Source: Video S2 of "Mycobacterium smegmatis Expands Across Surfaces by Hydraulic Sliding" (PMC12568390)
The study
The authors grow M. smegmatis, a non-flagellated mycobacterium, on soft 7H9 medium set with different solidifying agents. On Noble agar (0.2% in the standard recipe, 37°C, about 3 days) it forms colonies with centimetre-long protrusions, which they call digitate colonies. They examine how these protrusions are built and how they extend.

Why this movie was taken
It is part of the description of protrusion structure. The pellicle (the biofilm sheet on the upper surface) has been removed from a protrusion, and the protrusion is rocked while being filmed. The video is a single colour view with no added stain or fluorescent marker described; the related still images were taken on a dissecting microscope, but the set-up for this video is not stated in the text available. No scale bar or clock is visible in the first and last frames. Magnification and playback speed are not given. The black surround is not part of the specimen.

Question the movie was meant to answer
With the pellicle gone, what can be seen inside the protrusion, and which parts, if any, move when it is rocked?

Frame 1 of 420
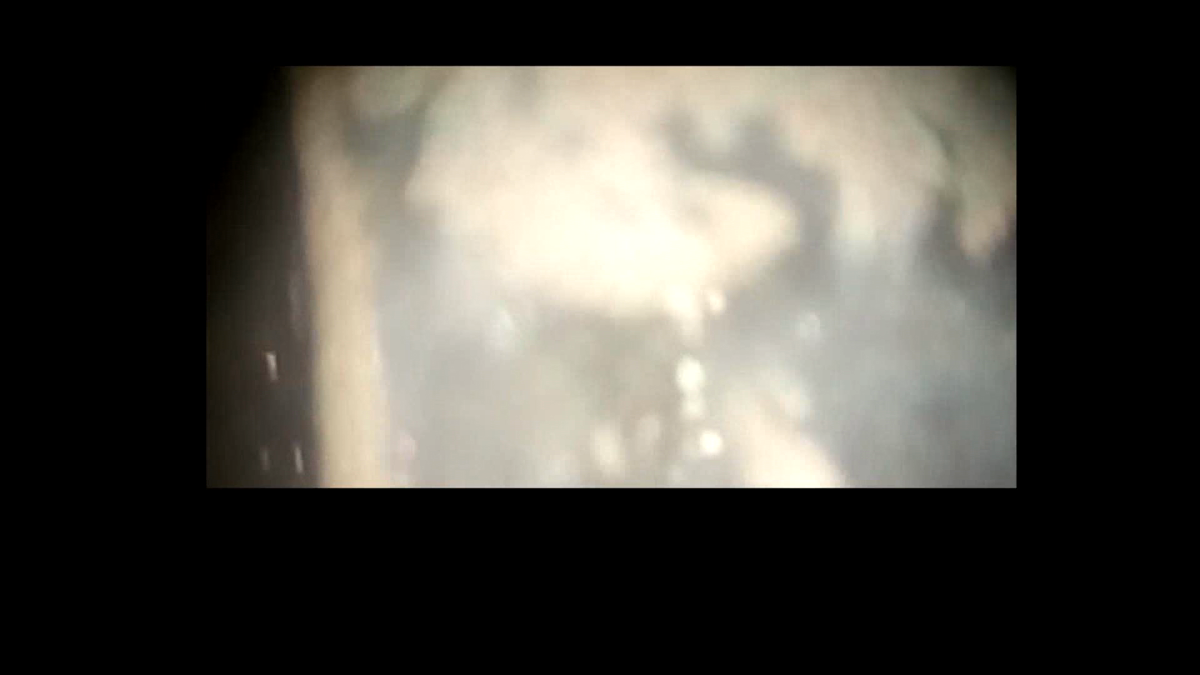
The system is a digitate protrusion of a *Mycobacterium smegmatis* colony, opened by peeling off the pellicle that normally roofs it. These cells have no flagella, so the protrusion must lengthen by other means. In other work, mycobacteria spread by sliding, in which growing cells push outward over a surface whose friction is lowered by envelope glycopeptidolipids. Their waxy, mycolic-acid-rich envelopes also make the cells stick together in clumps. Rocking tests whether the exposed interior is a cohesive biofilm or holds fluid and loose cells: attached matter should keep its place, while fluid should flow and carry unattached clumps with it.

At this first moment the protrusion appears to have a dense, continuous border, seen as the smooth pale band between the dark surroundings and the interior; this is probably a wall of packed cells. Inside it, thick opaque masses with ragged lobes are probably cell aggregates or pellicle remnants, since without stain the contrast comes mainly from how densely cells scatter light. Between them lies a hazier, greyer region that could be liquid with dispersed cells, thin biofilm or bare agar. A single, poorly focused frame shows no movement, so it cannot tell which parts are fluid, loose or anchored.

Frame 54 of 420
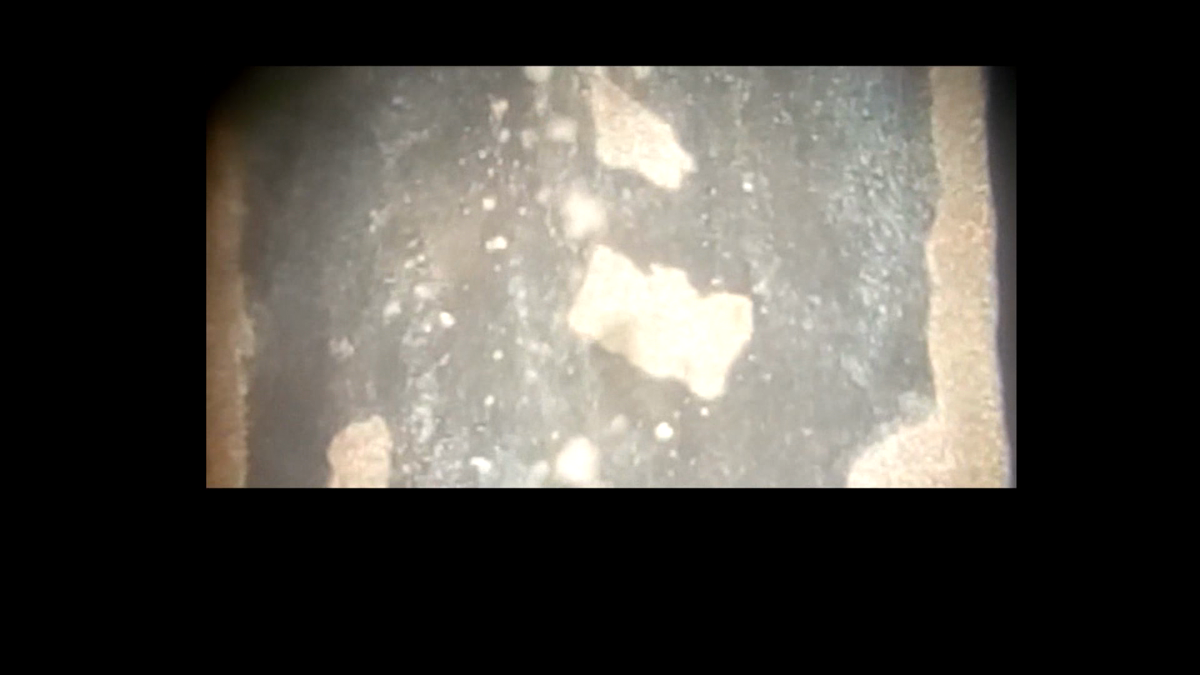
The opened protrusion is a trough that still holds moving fluid: fine specks, probably small cell clumps in suspension, stream lengthwise while the walls and larger pieces stay put. Once the view steadies after each swing, specks near the large flake pass from the inward lobe's end toward the smaller, triangular flake, at roughly half a percent of the trough's width per frame. The large flake, the brightest rounded clumps and the grain near one wall keep their spacing meanwhile, so this is not shared motion of the whole view. Rocking has probably set the fluid sloshing along the channel.

Two dense cell walls flank the thinner interior, supporting the earlier idea of a packed border. The flakes' angular, torn outlines suggest cohesive pellicle scraps, whose cells probably stay bound through waxy envelopes and biofilm matrix. The motionless speckled ground beneath is probably a thin bottom layer of cells, though textured agar could look similar. The lobe broadening from one wall could be attached biofilm or leftover pellicle. During the swings themselves everything streaks together, which hides any flow.

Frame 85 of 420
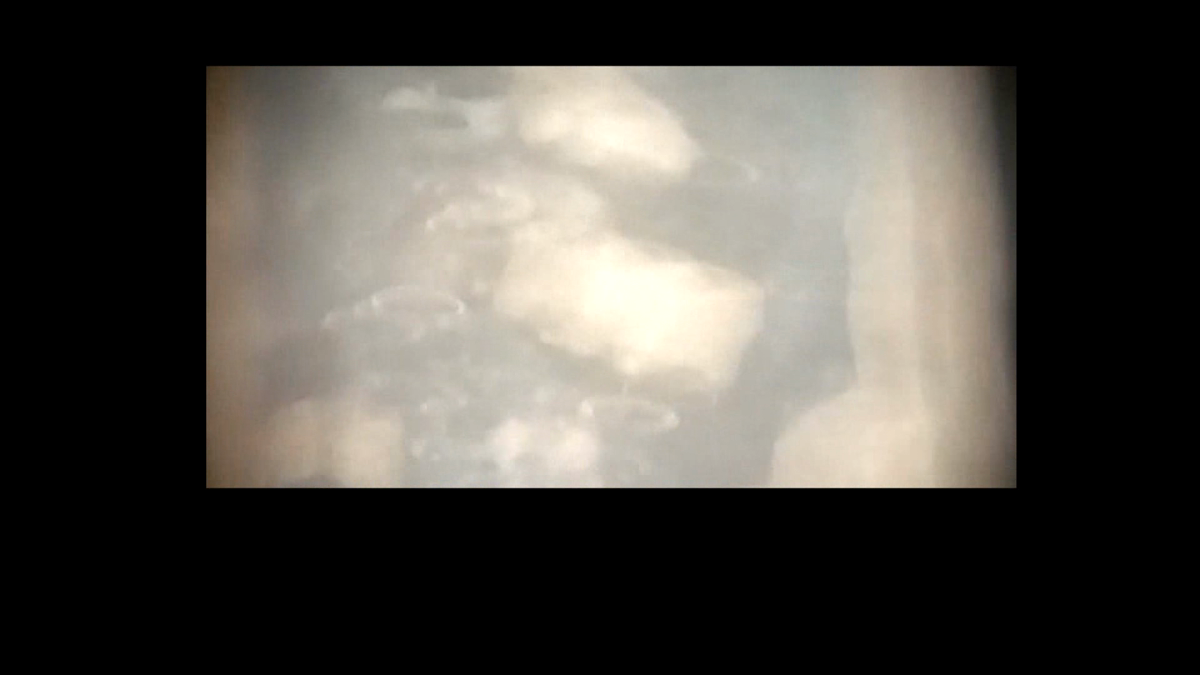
The suspension in the opened protrusion reverses direction after the next swing, so the fluid moves back and forth along the trough rather than only one way. With the opposite wall in view, the fine specks run toward the inward lobe's end, against their course by frame 54. One larger clump comes out from the lower edge of the large flake and moves to the side of a bright clump that has kept its place. The flake, the compact rounded mass and the bigger clumps do not follow, as pieces stuck to the floor, or too heavy to be carried, would behave. The sharp stretch is brief, so the speed is rough, but the direction is clear.

The opposite wall proves to be another narrow, continuous ridge, strengthening the picture of packed cells bordering a thinner interior. The rounded mass just inside it is probably another cell aggregate or pellicle remnant. At one point the clumps beside the flake are sharper than the flake itself, hinting that they lie at different depths. In the later swing, clumps draw out into streaks and loops while the flake and wall smear by a similar distance; those tracks record shared motion, and the blur hides any flow.

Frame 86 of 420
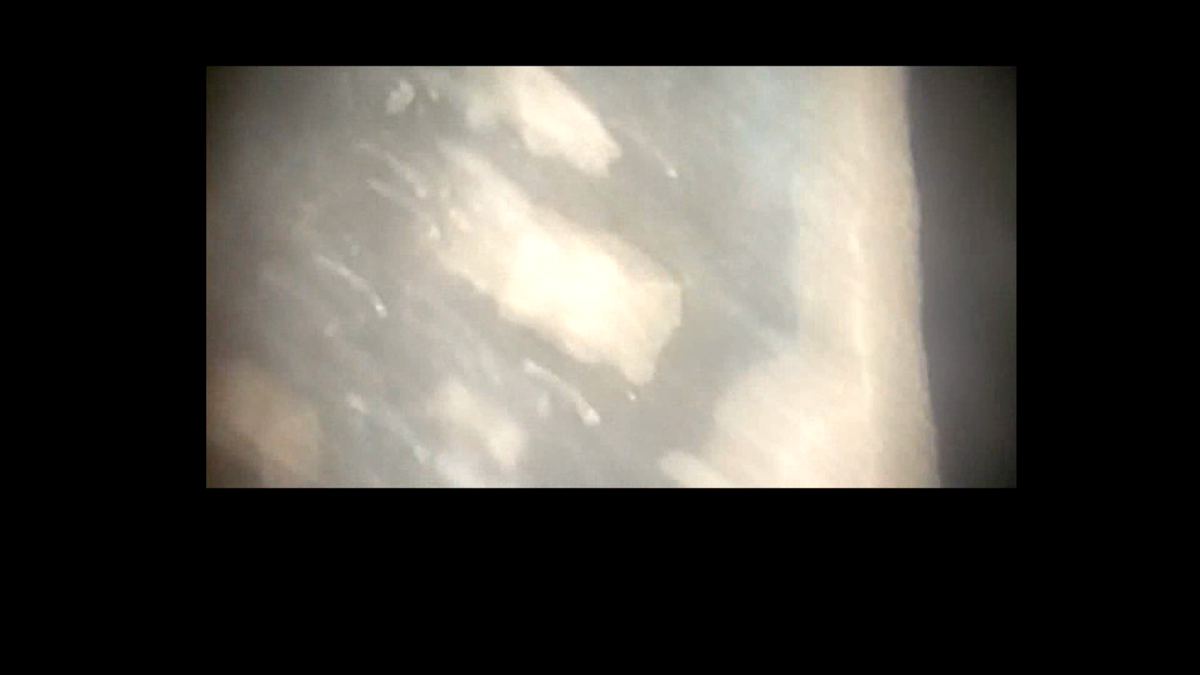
The bacterial masses in the opened protrusion swing together as a single body in this one-frame step, which adds nothing to the flow of fine specks seen before. The two large flakes, the small clumps and the rounded mass near the opposite wall all shift by almost the same distance, keeping their places relative to one another. The nearer wall follows the same way; its inner margin seems to shift slightly less, but smearing and depth could account for that. The diagonal tracks behind the clumps match smearing of the flakes, so they are not evidence of flow.

The swing also brings this wall into better focus. Its packed cells end abruptly at a continuous outer margin, and a narrow brighter crest runs along it, merging with the inward lobe. That crest could be a thicker ridge of cells or the torn edge where the pellicle was attached. A sharp limit suits a cohesive population, but doesn't show what holds it together.

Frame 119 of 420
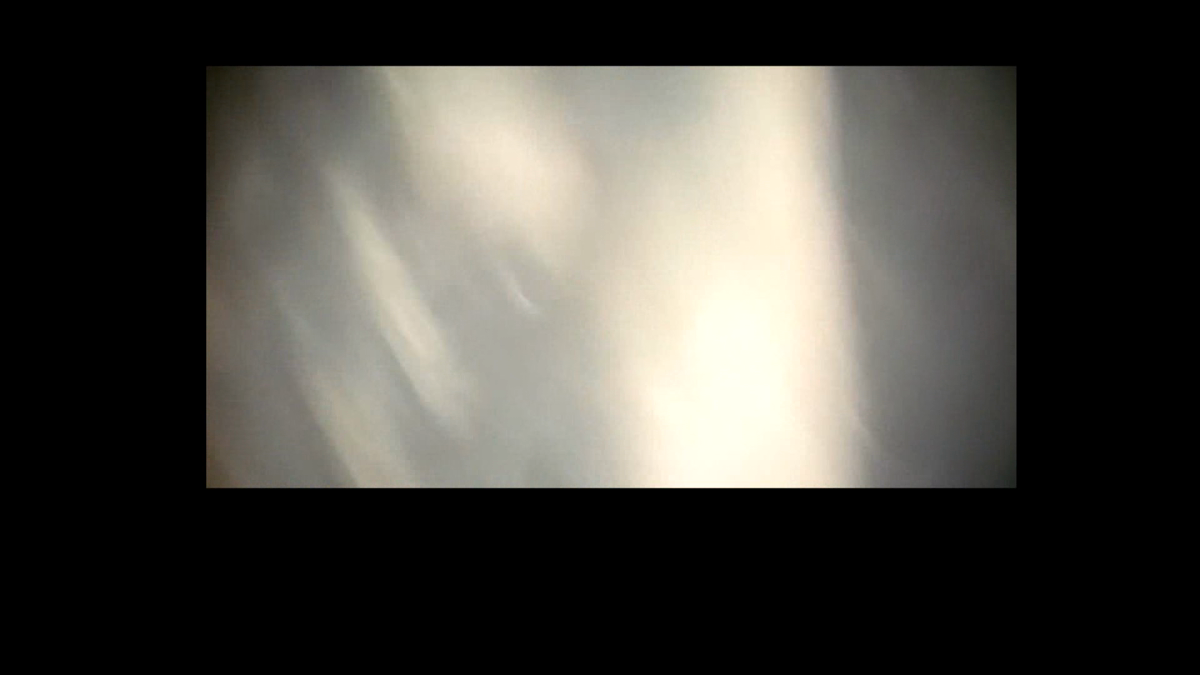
The opened protrusion's fluid runs back again, toward the triangular flake, and this time carries a large clump with it. While the view is briefly steady, the wall, its inward lobe, the large flake and a pair of rounded clumps keep their spacing. A ragged cluster leaves the floor beside the paired clumps, travels along the protrusion's length, slows, and comes to rest against a bright clump that has stayed fixed near the flake. Finer specks move the same way at a little over half a percent of the trough's width per frame. This is the third direction of flow in step with the rocking, as sloshing liquid would produce. The cluster's stop beside a fixed clump suggests that loose and attached cells can meet and perhaps stick through their waxy envelopes, although slackening flow alone could leave it there.

Sharp specks then cross both the interior and the ground outside while the wall is defocused; they lie at another depth and cannot be counted as protrusion contents. The final swing blurs everything, leaving the clumps' later behaviour unreadable.

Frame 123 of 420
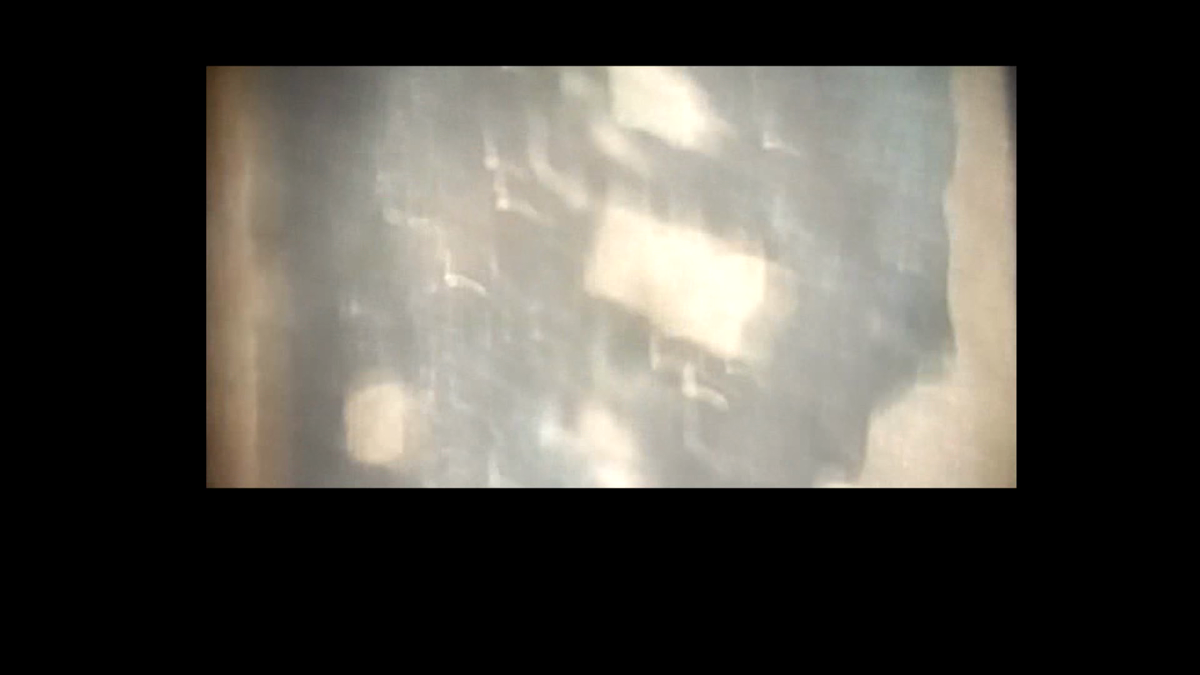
Rocking swings the opened protrusion as one unit, and no clump can be seen to move independently over this interval. The large flake, the rounded mass near the opposite wall, the nearer wall's inner edge and the smaller clumps keep nearly the same spacing as they travel. Specks scattered across the interior trace matching hooked paths, which is what shared motion would produce; clumps carried by a current should part from the flake or follow different tracks. This does not weaken the flow seen earlier, because the blur is longer than the distance such specks would drift between frames.

The nearer wall first shows a bright crest, then a flatter band with a shaded outer side, while its lobe shifts slightly less than the flake. A raised ridge of packed cells viewed from a changing angle would probably look like this, so the mismatch needn't mean slippage. With both walls back in view, the trough-like arrangement appears intact.

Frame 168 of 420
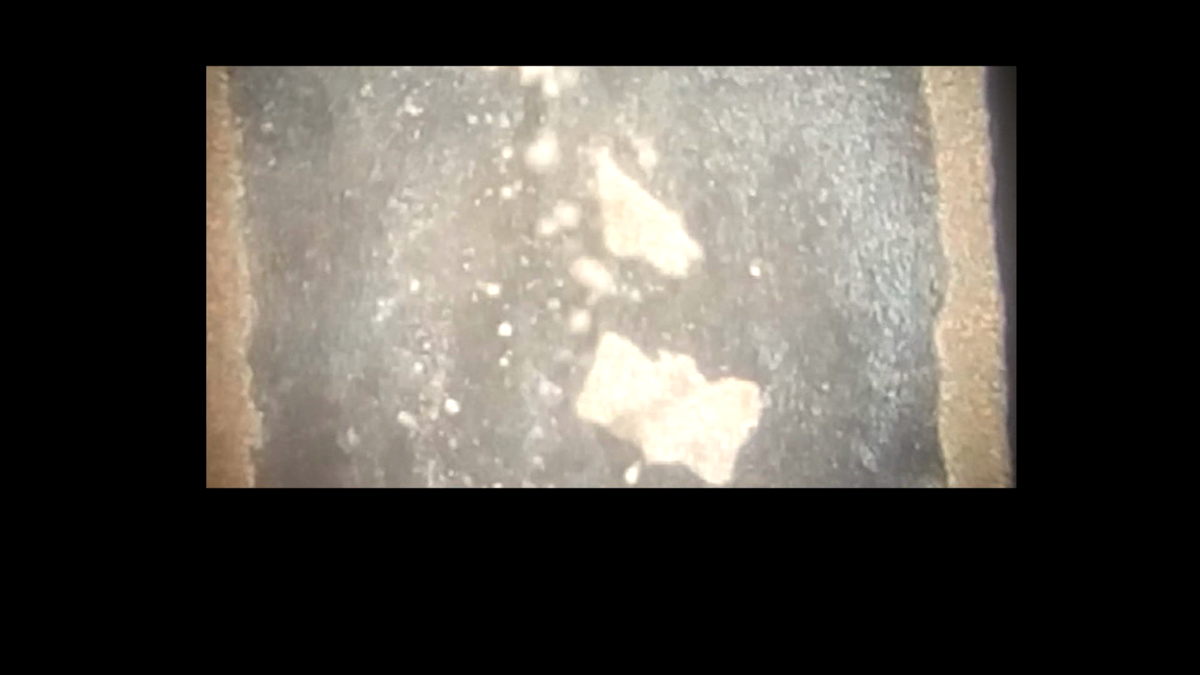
The suspension streams along the opened protrusion in bulk, now reversed again, from the triangular flake toward the inward lobe's end. Once the swing subsides, fine specks throughout the middle of the trough move the same way past walls, flakes and bright clumps that hold their spacing. A larger clump crosses the gap from the triangular flake to the large flake within about five frames and disappears at its margin, probably slipping under or over it. The specks move fastest near the midline, at close to one percent of the trough's width per frame, more slowly to the side, and not detectably beside the walls. Liquid dragging on its boundaries would flow like this. The speed falls to about half by the end, as sloshing dies away.

The speckled texture near the far wall keeps its place while the specks pass, so it is probably a bottom layer of attached cells, or agar surface, with the suspension lying over it. Larger pieces can also be displaced: the single rounded clump beside the large flake's corner at frame 54 has given way to two others, which then stay put. In the intact protrusion such fluid could carry cells beneath the pellicle, but here it only follows the rocking.

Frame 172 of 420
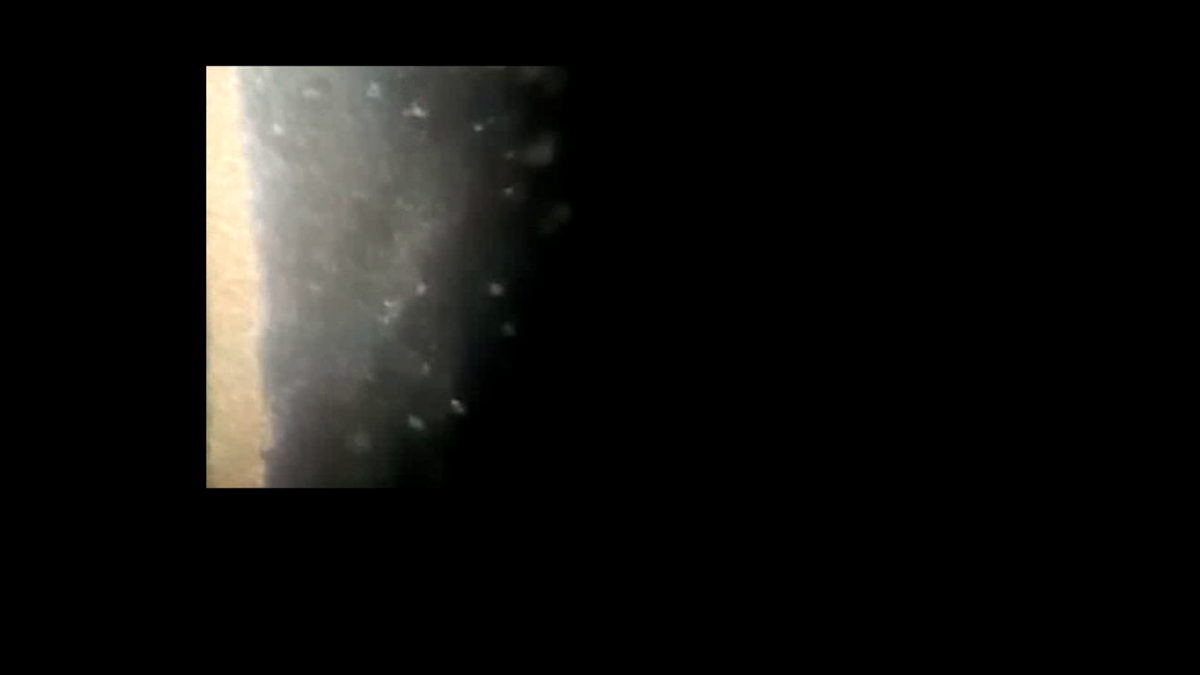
The light fails while the protrusion's suspension is still flowing: the flakes and clumps vanish because the illumination moves off them, not because fluid carries them away. In the few images before darkness reaches them, both flakes, the rounded clumps beside them and the bright specks on the near side hold their places. The fine specks near the flakes keep stepping toward the inward lobe's end, as they did by frame 168. The flow therefore had not stopped when the view was lost, though so short a stretch can't show how fast it was dying away.

The dimmer light does reveal more of the flakes' surface. The larger one divides into a paler and a darker part along an oblique line, probably a crease or step in thickness, which fits a torn piece of cohesive pellicle better than a rounded cell clump. The near wall stays brightly scattering, as densely packed cells would; its apparent broadening is probably glare rather than movement.

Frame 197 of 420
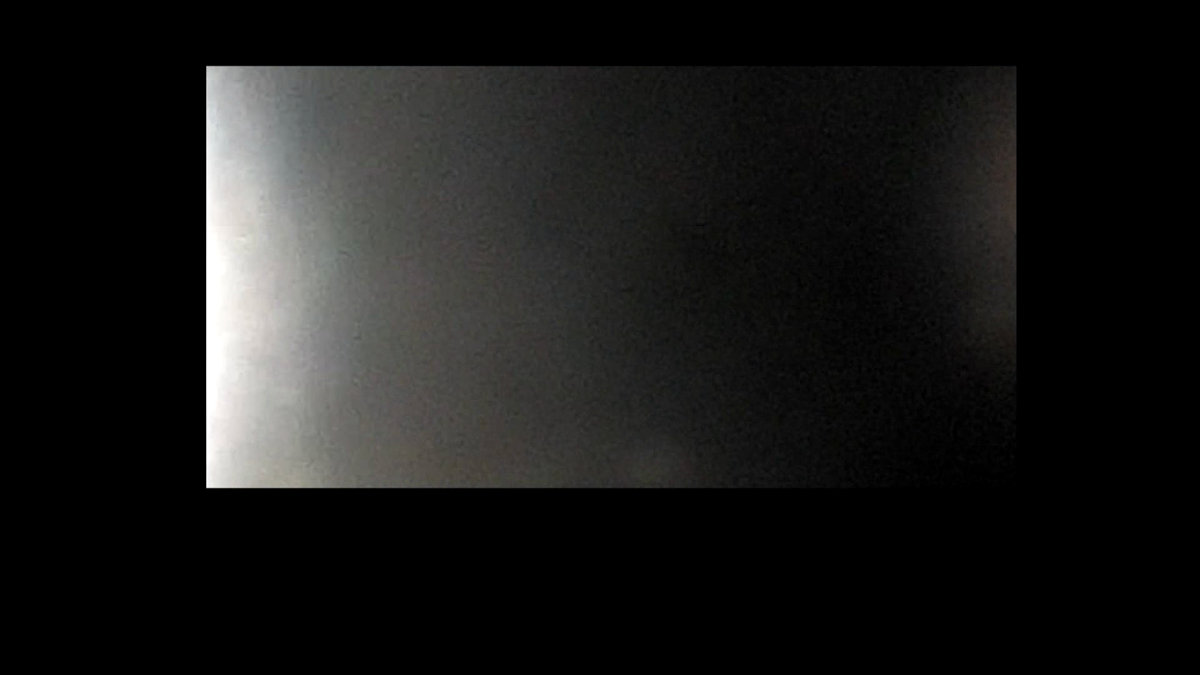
The protrusion can't be read over this interval: no wall, flake or clump is resolved, so there is no evidence that its contents flowed, settled or stayed still. The view is nearly black, then a diffuse glow strengthens along one side with no edge or texture of packed cells in it. The vague shading that slides across in between is equally featureless, so neither should be taken as a moving wall or a wave of fluid. Light or alignment was most likely lost and is only starting to return.

The case for a moving suspension therefore rests on the lengthwise streaming seen before the light failed. Because continuity is broken, a clump that reappears in a new place could have been carried by fluid, shifted by handling, or belong to another part of the protrusion. Only fresh movement against a steady wall or flake would add to it.

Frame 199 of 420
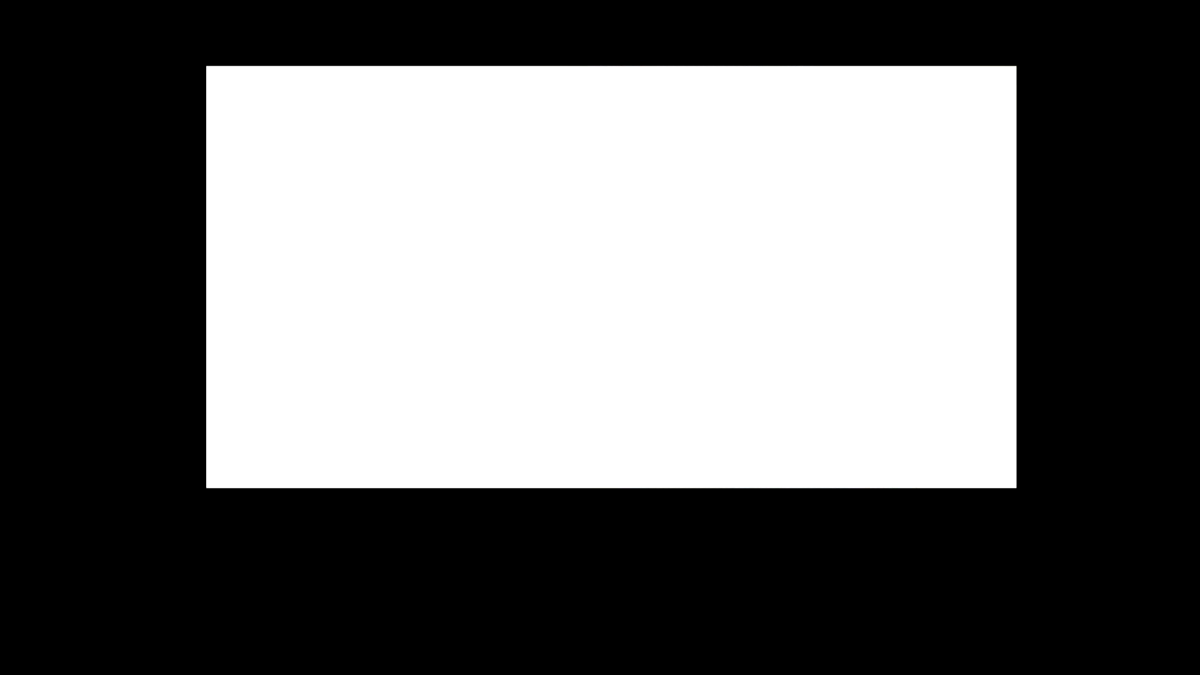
The protrusion's walls, flakes and clumps remain unreadable, so nothing here shows whether its contents flowed, settled or stayed attached. Light floods across within two frames until the detector saturates. The curved front of that glare has no cell texture behind it, so it should not be read as fluid spreading or as a packed wall swinging past. The blurred patches and lone bright speck just ahead of it appear only once and cannot be matched to any bacterial mass seen earlier.

Such a rapid change from near-dark to saturation most likely comes from the light or its alignment, whereas dense cells brighten a scene by scattering while still showing edges. The evidence for loose clumps is therefore unchanged, and testing it again needs the walls or flakes back in view as fixed references.

